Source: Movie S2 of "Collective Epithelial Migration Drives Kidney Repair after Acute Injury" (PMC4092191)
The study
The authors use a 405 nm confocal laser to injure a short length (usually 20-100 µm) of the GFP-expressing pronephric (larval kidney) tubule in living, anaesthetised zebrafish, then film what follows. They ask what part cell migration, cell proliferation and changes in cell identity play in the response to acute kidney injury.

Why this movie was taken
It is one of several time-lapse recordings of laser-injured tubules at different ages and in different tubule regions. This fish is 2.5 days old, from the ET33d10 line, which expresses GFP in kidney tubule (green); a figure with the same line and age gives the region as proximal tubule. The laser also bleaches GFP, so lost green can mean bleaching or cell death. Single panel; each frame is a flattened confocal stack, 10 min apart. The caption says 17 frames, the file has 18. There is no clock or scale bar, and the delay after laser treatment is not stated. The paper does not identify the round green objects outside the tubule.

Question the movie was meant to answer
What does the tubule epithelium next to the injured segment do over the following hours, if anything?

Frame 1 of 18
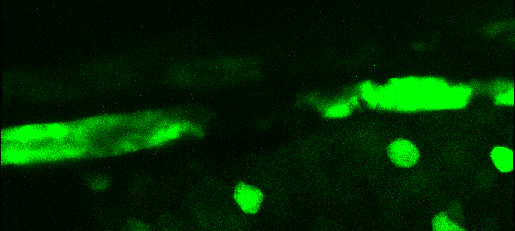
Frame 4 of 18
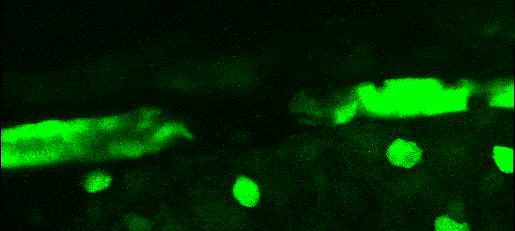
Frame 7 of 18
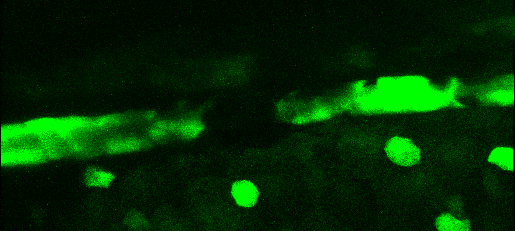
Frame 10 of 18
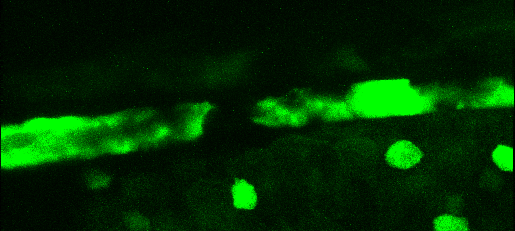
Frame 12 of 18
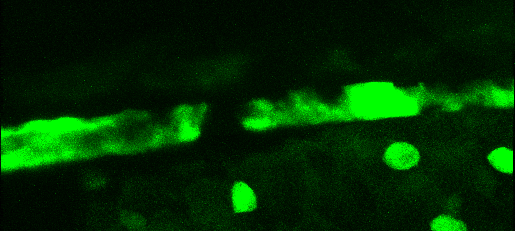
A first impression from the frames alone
Segments on both sides of two breaks travel the same way, so the gap may close by one-way migration, not two-sided wound closure. Seen: the very bright stretch moves into the injury, the near end of the distant tubule creeps the same way, and the less bright tubule slides in that direction too, away from the gap. Only one segment is heading into the wound. The bright stretch has a free or thinly attached end at both its front and rear, yet only one end leads. Established: pronephric epithelium migrates collectively toward the glomerulus in a flow-dependent way at these ages. Inference: cells may keep a polarity set before injury, and the gap closes because the segment behind it catches up with the one ahead. A free edge alone would predict advance from both ends of the island and from both sides of the gap.

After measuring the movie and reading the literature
Kidney wound closed mostly from one side
In the one young fish filmed here the cut kidney tubule was closed mostly from one side while much of the visible tubule drifted the same way, which fits the normal sliding of this tubule at this age added to two-sided wound closure, a behaviour later papers have already described.

The larval zebrafish kidney tubule is not still at 2.5 days: its lining slides toward the glomerulus at about 6-7 um/h (PMC3399848). Does this wound close by that one-way traffic alone?

What cannot be tested comes first. This is one wound in one fish, with unstated orientation, no identified uninjured tubule and no double wound. And in 0 of 3 other measurable movies was closure one-sided: both edges advance, the left more. That is opposite to this movie; those fish are older and the edges are not drift-corrected.

The broad asymmetry is real here. The right-hand tip crosses about 106 pixels, near 17 um/h, while the left tip ends near where it began. Both ends of the bright stretch move left. The left tubule away from the wound moves left by 28-31 pixels at 3 of 3 positions, against 4.6 for two sharp yolk cells. Faint yolk texture and dorsal features also shift left, so some drift remains possible. The distant segment's movement is weak and uneven.

Two parts of the observation fail. The left tubule does not slide as a block: at 4 of 4 positions near the wound it moves only 8-13 pixels before drift correction, though two of these track poorly. Its tip enters the gap by 19 pixels in frames 2-6, then holds; some of this could be a dim cell brightening. And the 'second break' is not shown to be a break: the link behind the bright stretch stays well above background in 18 of 18 frames, and over three times the empty wound in frames 1-14. With no demonstrated rear free edge, the argument about free edges has no test here.

The source paper calls closure bi-directional, shows this field in Fig 2A and sums both sides in Fig S3; I found no comment on asymmetry. Later work supplies a likely explanation. In fish of about 2 days, cells behind the wound continue or speed up, cells ahead reverse, and distant cells carry on anteriorly (PMC6131511; PMC9322613). PMC6131511 also wounded both sides of a cluster, and border cells covered each wound wherever it lay.

So: a real asymmetry in one fish, overstated as 'not two-sided'. The likeliest reading, about 70%, is known developmental migration plus known wound migration; mechanism and head direction are inferred. What is left as new is a matter of degree: a front edge that nearly stalls where later papers describe reversal.

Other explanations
1. Pure one-way migration with no wound response on the left. About 15%. For: net left-tip movement from frame 1 is near zero and flat after frame 6. Against: 19 px advance in frames 2-6 at both thresholds, and near-wound tissue lagging behind tissue farther left.
2. Tissue or stage drift. About 5% as the sole cause, about 25% as a contributor. For: yolk texture -2 to -15 px, dorsal features -22 to -50 px. Against: sharp yolk cells -4.6 px; movement along the left tubule is not uniform.
3. Unequal laser damage: the left-edge cells were hurt and slow. About 20% as a contributor. For: the left end is dim and recedes in frames 1-2. Against: it then protrudes. Viability was not measured.
4. An island with two free ends of which only one leads. About 5%. The rear link is above background in 18 of 18 frames, so a free rear end is not shown.
(Percentages for contributors overlap with the main explanation.)

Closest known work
Nearest: PMC6131511 (opened, passages). Same: laser wound at about 2 dpf, anterior-edge cells reverse, posterior cells continue, distant cells keep moving posterior-to-anterior. It also wounded both sides of a cell cluster: border cells covered the wound 'regardless of its localization' while the centre stopped; repair largely independent of flow. Differs: other lines, known orientation, tracked cells, clear reversal rather than a near-stalled left edge. Left as new: only that difference of degree, in 1 fish.
PMC9322613 (opened, passages): posterior cells speed up, anterior cells reverse until the gap closes.
PMC3399848 (opened): normal migration 6-7 um/h; direction reverses when flow is acutely blocked.
PMC9455417 (opened, passages): 80-um gap closed in 3 h; flanking proximal and distal leading cells tracked.
PMC5069491 (opened, passages): caudal movement and severing from the 12-somite stage; different stage and mechanism.
PMC4092191: source paper.

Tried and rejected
Bright stretch as a two-ended island: rejected, rear link never falls to background in 18 of 18 frames. Left tubule as one sliding block: rejected by tracking at 8 positions with 6 window/filter variants and forward-back checks. Earlier tracker without high-pass filtering gave similar values. Faint upper band as an uninjured control: unidentified, out of focus, and its intensity centroids disagreed with its tracks, so not relied on. Drift-correcting S1/S4/S5 by the opposite tubule: tracks inconsistent along its length. A guessed id for a 2009 migration paper opened an unrelated cancer paper. Searches 28 and 34 gave nothing closer.

